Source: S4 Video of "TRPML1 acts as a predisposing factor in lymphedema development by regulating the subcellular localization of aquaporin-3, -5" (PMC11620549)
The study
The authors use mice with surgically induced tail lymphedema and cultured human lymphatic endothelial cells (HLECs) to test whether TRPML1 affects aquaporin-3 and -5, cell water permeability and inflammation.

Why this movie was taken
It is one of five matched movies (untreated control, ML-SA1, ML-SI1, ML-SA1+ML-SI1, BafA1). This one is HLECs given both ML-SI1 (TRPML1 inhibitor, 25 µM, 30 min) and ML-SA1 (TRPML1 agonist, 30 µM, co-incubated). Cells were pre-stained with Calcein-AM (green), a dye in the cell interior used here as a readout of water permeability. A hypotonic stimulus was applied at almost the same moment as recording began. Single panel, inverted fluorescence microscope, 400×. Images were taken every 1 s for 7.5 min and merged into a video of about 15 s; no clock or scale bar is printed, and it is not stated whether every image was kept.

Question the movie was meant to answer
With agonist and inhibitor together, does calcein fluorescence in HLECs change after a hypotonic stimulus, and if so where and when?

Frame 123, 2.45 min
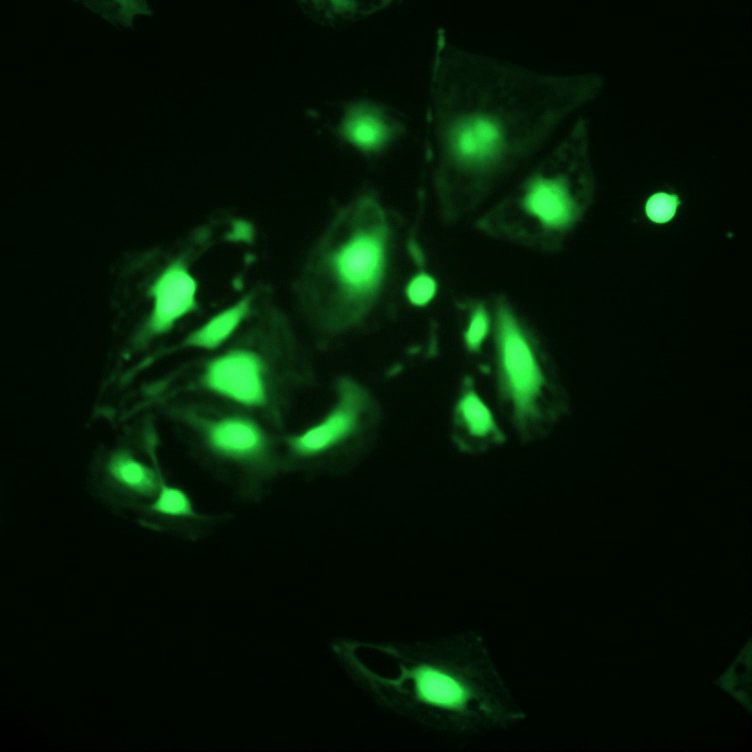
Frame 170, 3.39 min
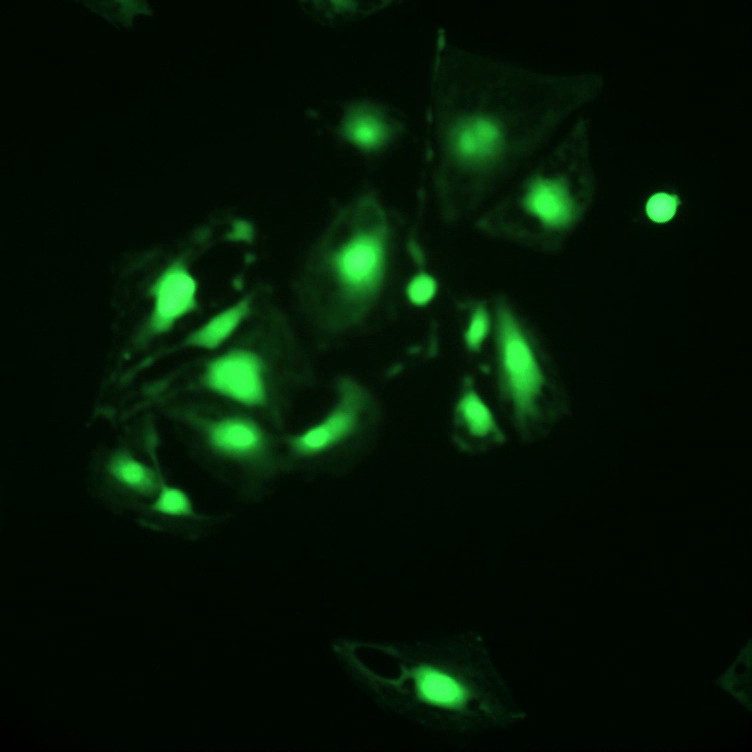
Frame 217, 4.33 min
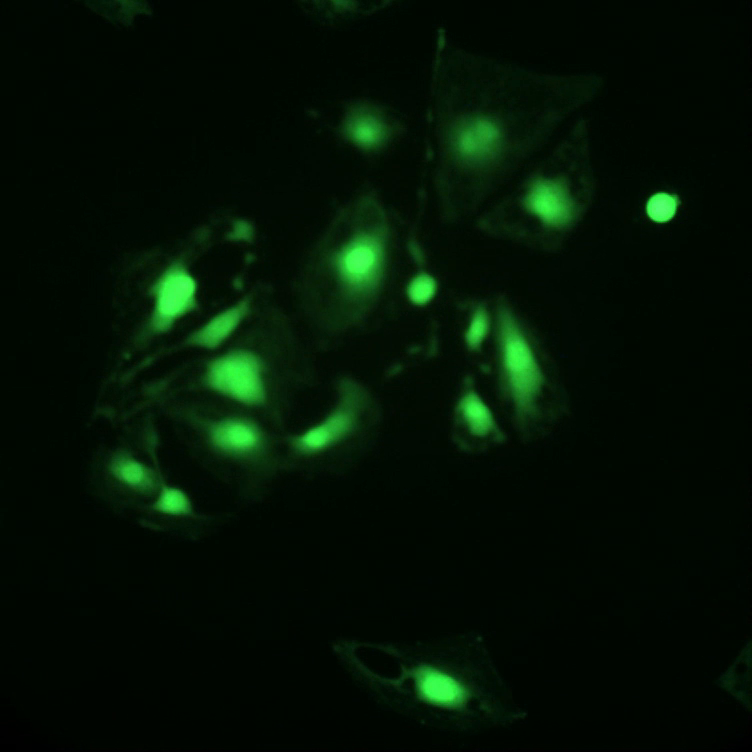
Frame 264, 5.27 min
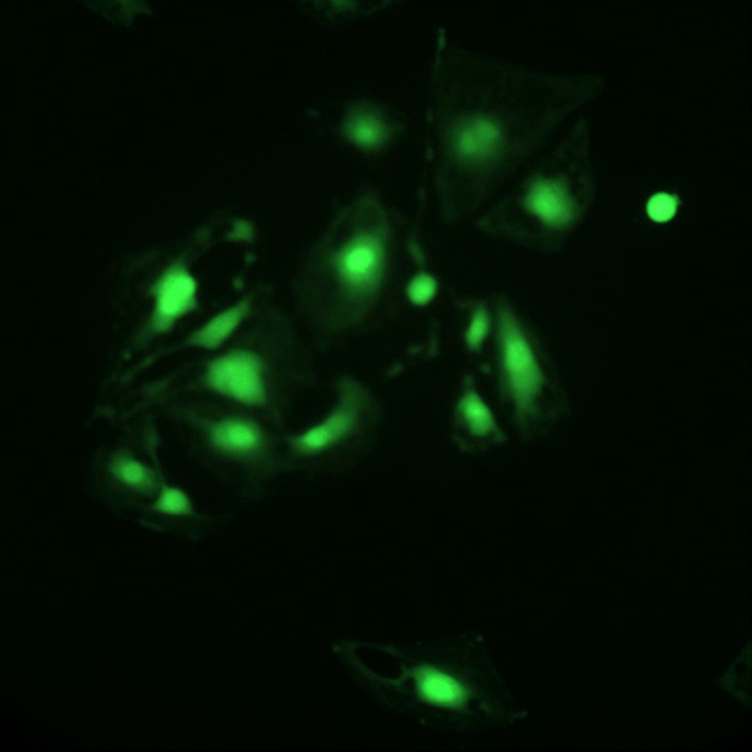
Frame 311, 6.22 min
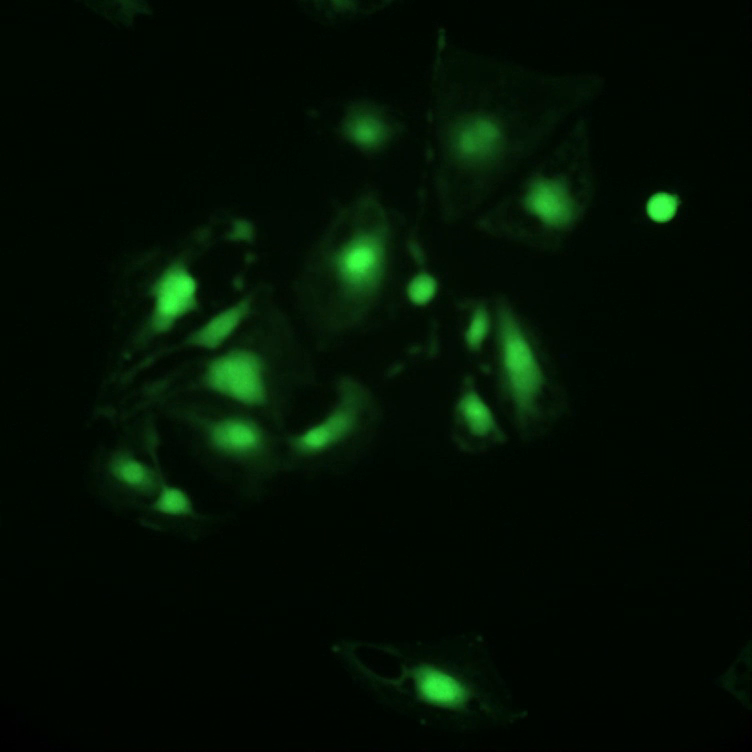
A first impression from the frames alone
A few pointed corners of one cell gain calcein signal one after another while its lamella fades. Seen: compact spots stand out at separate pointed corners or margins of this cell and persist to the end, against a lamella that almost disappears. The earlier notes date them to about 1.6, 2.6 and 4.9 min. Bleaching and dye export can only reduce signal, so a true gain needs local thickening, cytosol gathered into a retracting tip, a bleb, local dequenching, or a tip moving into focus. Inference: the spots sit at tips rather than at random margin positions, so stress at adhesion-anchored corners during osmotic change is plausible. They could also be a weak, late form of the agonist response that escapes ML-SI1. The staggered onset argues against a single focus jump, but not against slow drift across a tilted margin.

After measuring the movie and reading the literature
Late, slow edge spots appear despite the inhibitor
In one cell given both a TRPML1 activator and its inhibitor, four small bright spots slowly form at the edge minutes after the watery shock, and similar spots form in the inhibitor-only movie but not in the untreated or BafA1 movies, although the paper reports spots only with the activator.

What cannot be tested comes first. No membrane dye, z-stack, isotonic or low-light control exists, so bleb identity and cause are inferred. There is one field per treatment.

The first reader was right that one isolated lymphatic endothelial cell brightens at its edge while its lamella fades. Four spots in this one cell, of roughly 20 in the field, rise in raw, background-corrected signal: top-right corner at about 1.6-2 min, lower margin at 3-3.6, right tip at 3.3-4, top-left corner at about 5. Three of the four are corners; the lower one is on a smooth margin. They stay to the end.

Little dye is gained. In a wide aperture the first spot only falls, and the others regain 9-22% after long falls. The event is mainly local gathering of cytosol into a compact body.

The other movies test part of the interpretation. With ML-SA1, about 105 persistent spots are detected. They appear near frame 30-34, first as discs and rings, then shrink; six of six measured rise in 16-30 s. With ML-SI1 alone, late slow spots appear in a central cluster; the two detected spots that were traced rise over about 90 s and persist. Untreated and BafA1 fields give none at the same or half the threshold, although both end dimmer. Since the inhibitor-only field has no agonist, escape of the agonist response is not needed. Stress at adhesion-anchored corners is untested.

Late, slow blebs or bleb-like swellings remain the best explanation, at about 0.6. Focus drift is the main rival, at about 0.2. This movie loses 22% of its sharpness after about frame 91, more than NC (18%) or BafA1 (9%), and the round cell's edge softens; the right tip narrows, which refocusing would also give. Against drift, onsets are minutes apart in one cell and two spots widen as they grow.

The paper reports spots for ML-SA1 only and states that they were not observed in other groups. Fig 5A, one early time point per group, would miss these. The movies qualify that statement for two groups, but leave the main contrast intact: the ML-SA1 burst is earlier, brighter and far wider. Hypo-osmotic blebbing is well known (PMC4255193), and the related renal calcein study recorded 35 s only (PMC9861594).

So this is a known kind of event in a new setting. Whether ML-SI1 promotes it is open. Counting margin spots over 8 min in many fields, with isotonic and low-light controls, would decide.

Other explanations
1) Focus drift bringing raised tips into focus, alone: about 0.2. For: after about frame 91 this movie loses more sharpness (0.0239 to 0.0187, 22%) than NC (18%), ML-SI1 (13%) or BafA1 (9%); the round cell's edge softens 0.23 to 0.13 and the lone cell's lower margin 0.45 to 0.34; A has no wide-area gain; D narrows. Against: onsets are minutes apart in one cell, B and A widen, the hole edge and another cell's edge stay sharp, and NC drifts almost as much without spots.
2) Cytosol gathered into retracting tips without a bleb: about 0.15. For: C and D are refilling tips, D shifts about 3 px, wide-area gain is small. Against: B arises on a smooth margin.
3) Triggers, separate from form. Agonist response escaping ML-SI1: about 0.15; similar spots occur with no agonist and rise several times slower than in ML-SA1. Light damage or osmotic stress in susceptible cells: about 0.5; no isotonic or low-light control exists, and absence in NC and BafA1 is only weak evidence against it.
4) Display scaling, debris or saturation: under 0.05. The moving debris was detected separately as a one-bin track.

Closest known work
Nearest: PMC11620549 (source, passages read): same movies; spots reported with ML-SA1 only.
PMC9861594 (passages read): same drugs in kidney collecting duct cells, calcein swelling kinetics by plate reader over 35 s; ML-SI1 alone and BafA1 without effect. No local spots in the passages read, and the recording is too short for late ones.
PMC4255193 (passages read): sudden hypo-osmotic challenge gives blebs in 82% of stem cells and 62% of differentiated cells, imaged for 7 min. Same kind of event; suspended cells, bright field, no TRPML1 drugs.
PMC3616121 (abstract and introduction passages read): local drops in osmolarity start bleb-like protrusions with aquaporin-9; different cell and channel.
PMC7339229 (search abstract only): endothelial blebbing by microtubule drugs through FAK/Rho/ROCK.
Left as new: only the late, slow, sparse form in the two ML-SI1-containing movies, against the source's statement that other groups lack spots.

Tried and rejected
Fading-lamella contrast only: rejected, raw minus background rises in 4 of 4, though wide-area flux mostly does not. Exposure jump: big jumps are at frames 28-75, before the visible rises. Saturation: only in the cell body. Debris: a moving particle by the round cell.
Detector, threshold 4, persistent: 5 here (4 spots plus one site by the round cell), 105 ML-SA1, 13 ML-SI1, 0 NC, 0 BafA1. Threshold 2: 6, 112, 17, 0, 0. Threshold 1.5: 11, 116, 21, 3, 2, where noise begins. NC and BafA1 end dimmer (mean 5.0 and 5.3) than this movie (14.6), so an absolute threshold is less sensitive there, but ML-SI1 (6.6) is nearly as dim and still gives 13. Some ML-SI1 hits lie on desaturating or bright cell parts, so 13 is an upper count; 2 were traced. A third ML-SI1 position, guessed by eye, showed no rise. Some Gaussian fits of ML-SA1 spots failed or hit bounds, so their widths are not used. Automatic onset for A and D rejected.

